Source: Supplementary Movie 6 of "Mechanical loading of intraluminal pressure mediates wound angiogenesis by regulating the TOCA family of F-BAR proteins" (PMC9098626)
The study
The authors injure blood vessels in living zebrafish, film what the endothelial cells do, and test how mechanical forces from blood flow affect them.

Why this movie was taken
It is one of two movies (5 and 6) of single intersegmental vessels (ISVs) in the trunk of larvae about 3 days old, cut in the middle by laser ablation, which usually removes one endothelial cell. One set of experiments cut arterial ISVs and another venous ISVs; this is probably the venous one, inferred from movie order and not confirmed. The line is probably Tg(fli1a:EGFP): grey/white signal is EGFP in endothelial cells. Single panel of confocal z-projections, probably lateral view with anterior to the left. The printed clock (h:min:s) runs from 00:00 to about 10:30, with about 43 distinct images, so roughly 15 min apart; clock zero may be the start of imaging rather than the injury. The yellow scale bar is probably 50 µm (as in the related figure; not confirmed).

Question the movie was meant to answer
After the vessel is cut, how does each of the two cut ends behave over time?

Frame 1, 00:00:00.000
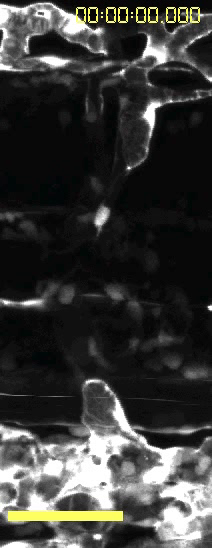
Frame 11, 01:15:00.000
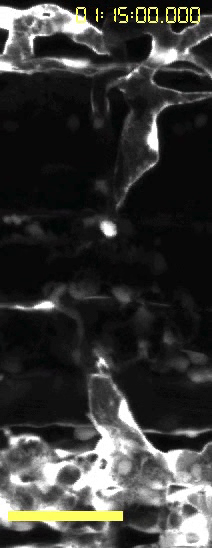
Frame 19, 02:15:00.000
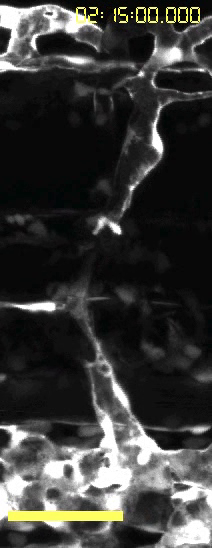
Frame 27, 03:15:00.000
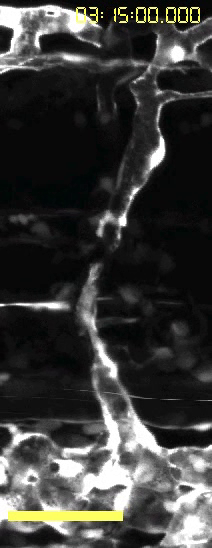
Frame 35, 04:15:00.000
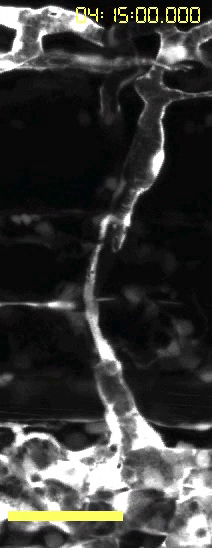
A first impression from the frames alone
A body stranded by the cut revives and is taken in as the tip of the dorsal stump. Frames: at 0:00 a small bright body is separate from the stump except for a faint strand. It holds out a short process at 0:30-0:45, rounds up at 1:15, unfolds into a fork by 1:30, touches the stump from about 1:45 and is as bright as the link by 2:45. Its two prongs then point into the gap. Inference: a surviving endothelial cell or fragment may be salvaged as a ready-made tip, so the dorsal end can gain length without making a new sprout. The background treats ablation as removal of a cell and does not mention reuse. An attached phagocyte, or a cell that was always joined by an unresolved tether, remains possible.

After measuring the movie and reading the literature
Stranded bright body disappears, not reused as tip
In one filmed fish vessel, a bright body left in the cut changes shape and touches the regrowing end, but the vessel grows past it and the body later breaks into grains and disappears, which looks more like debris removal than reuse.

After a venous trunk vessel is cut, does the dorsal stump reuse a leftover piece as its tip? The deciding tests (a macrophage marker, photoconversion of the body, z-slices) cannot be run on this movie, so identity and cause remain inferred. What can be tested is whether the body leads the tube and stays in it. In the one body of this one vessel, it does not appear to.

The early observation is largely real. A compact EGFP-bright body lies below the stump at 0:00, becomes notched, then round at 1:15, then an arch from 1:30. The dim stretch separating it from the stump closes from 14.2 µm to zero by 1:45, mainly because a thin stump process grows down. A faint strand already exists at 0:00, so it may never have been free.

The reading as a salvaged tip fails on what follows. From 2:30 the prong that leads into the gap looks like a dimmer, separate process from the stump wall; the bright arch stays behind. From 5:00 the arch is a group of grains. Between 6:45 and 7:00 detected spots fall from 21 to 3 and bright pixels from 84 to none, while vessel wall, ventral tube and muscle signals hold.

Some measurements do not help this reading. Signal moves from knot to arm at 4:30-4:45, but the wall control dims 15%; at 5:30-6:30 the trend reverses as the vessel drifts across the windows. A departing cluster was not found at 7:00. Partial fusion of the right lobe is therefore not excluded.

None of five other cut-vessel movies, all arterial, shows a remnant becoming a tip. Granular reporter-positive bodies gather at the cut in two. In one, Movie 21, a cluster sits by a round remnant for hours and then moves up along the vessel while the stump passes.

The best explanation is clearance of ablated-cell material, probably by a phagocyte (0.70). Death and break-up without one is the main rival (0.15). The nearest paper opened, PMC6028026, shows macrophages staying with laser-cut trunk vessels during repair and, days later, holding GFP endothelial material. What is left as new is one unlabelled time course.

The source paper shows this vessel in Supplementary Fig. 1c with the body visible but undiscussed; its 2.6 hpi upstream arrowhead lies near the body. Whether that affected the plotted lengths is untested.

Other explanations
1. Live endothelial cell or fragment salvaged as the tip (first reader): about 0.05. For: fork, contact, bright knot at the stump wall 2:45-4:30. Against: the leading process looks distinct; the body granulates and disappears.
2. Partial salvage, with the right lobe kept in the wall and the left arm cleared: about 0.10. For: the knot forms just where the right lobe met the stump, and persists dimmer after 4:45; knot-window signal rises at 5:30-6:30. Against: the knot window falls to about 14k when the grains vanish. Overlap prevents exclusion.
3. Dying, perhaps still tethered, endothelial fragment that breaks up and is degraded or washed away without a phagocyte: about 0.15. For: faint strand at 0:00; grains nearly stationary for 1.5 h (correlations 0.79-0.94). Against: early shape changes; all spots go in one step.
4. Drift, focus or duplicate-frame artefact for the whole sequence: rejected for the disappearance by stable muscle, ventral tube and wall signals.

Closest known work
PMC6028026 (opened by passages), nearest: ISV microlaser ablation in fli:GFP; mpx:GFP; mpeg:mCherry larvae. Macrophages stay with repairing vessels through sprouting and anastomosis; at later resolution stages (7 days) some contain phagocytosed GFP endothelial material. Same: injury, vessel, reporter. Differs: macrophages are labelled; the GFP uptake shown is days later. Left as new: only the time course of one unlabelled body over 7 h, not a new principle.
PMC8175085 (opened by passages): ISV laser ablation at 4 dpf; macrophages at the wound by 3 h but not 15 min, and required for regeneration. No body fate in the passages read.
PMC5493593 (opened by passages): macrophages contact collapsed ends of ruptured vessels, then repair follows; cites mechanical repair by macrophages after laser damage. Differs: hypoxia-linked rupture.
PMC9098626 (source, opened): same movie, body not discussed.

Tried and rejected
- Phase-correlation drift: unreliable because vessel growth altered the reference; replaced by a muscle blob.
- Left/right split over y 205-255: contaminated by the ventral sprout from about 4:00; repeated with tighter windows, which still overlap as the vessel shifts right.
- Transfer of material back to the body at 4:30-4:45: downgraded, since the wall control falls 15% and a later trend reverses.
- Knot tracking after 6:45 follows ordinary wall, so it is no proof of incorporation.
- Finding where the grains went at 7:00: no convincing departing cluster.
- One literature search for salvaged endothelial fragments: nothing close; weak evidence of absence.

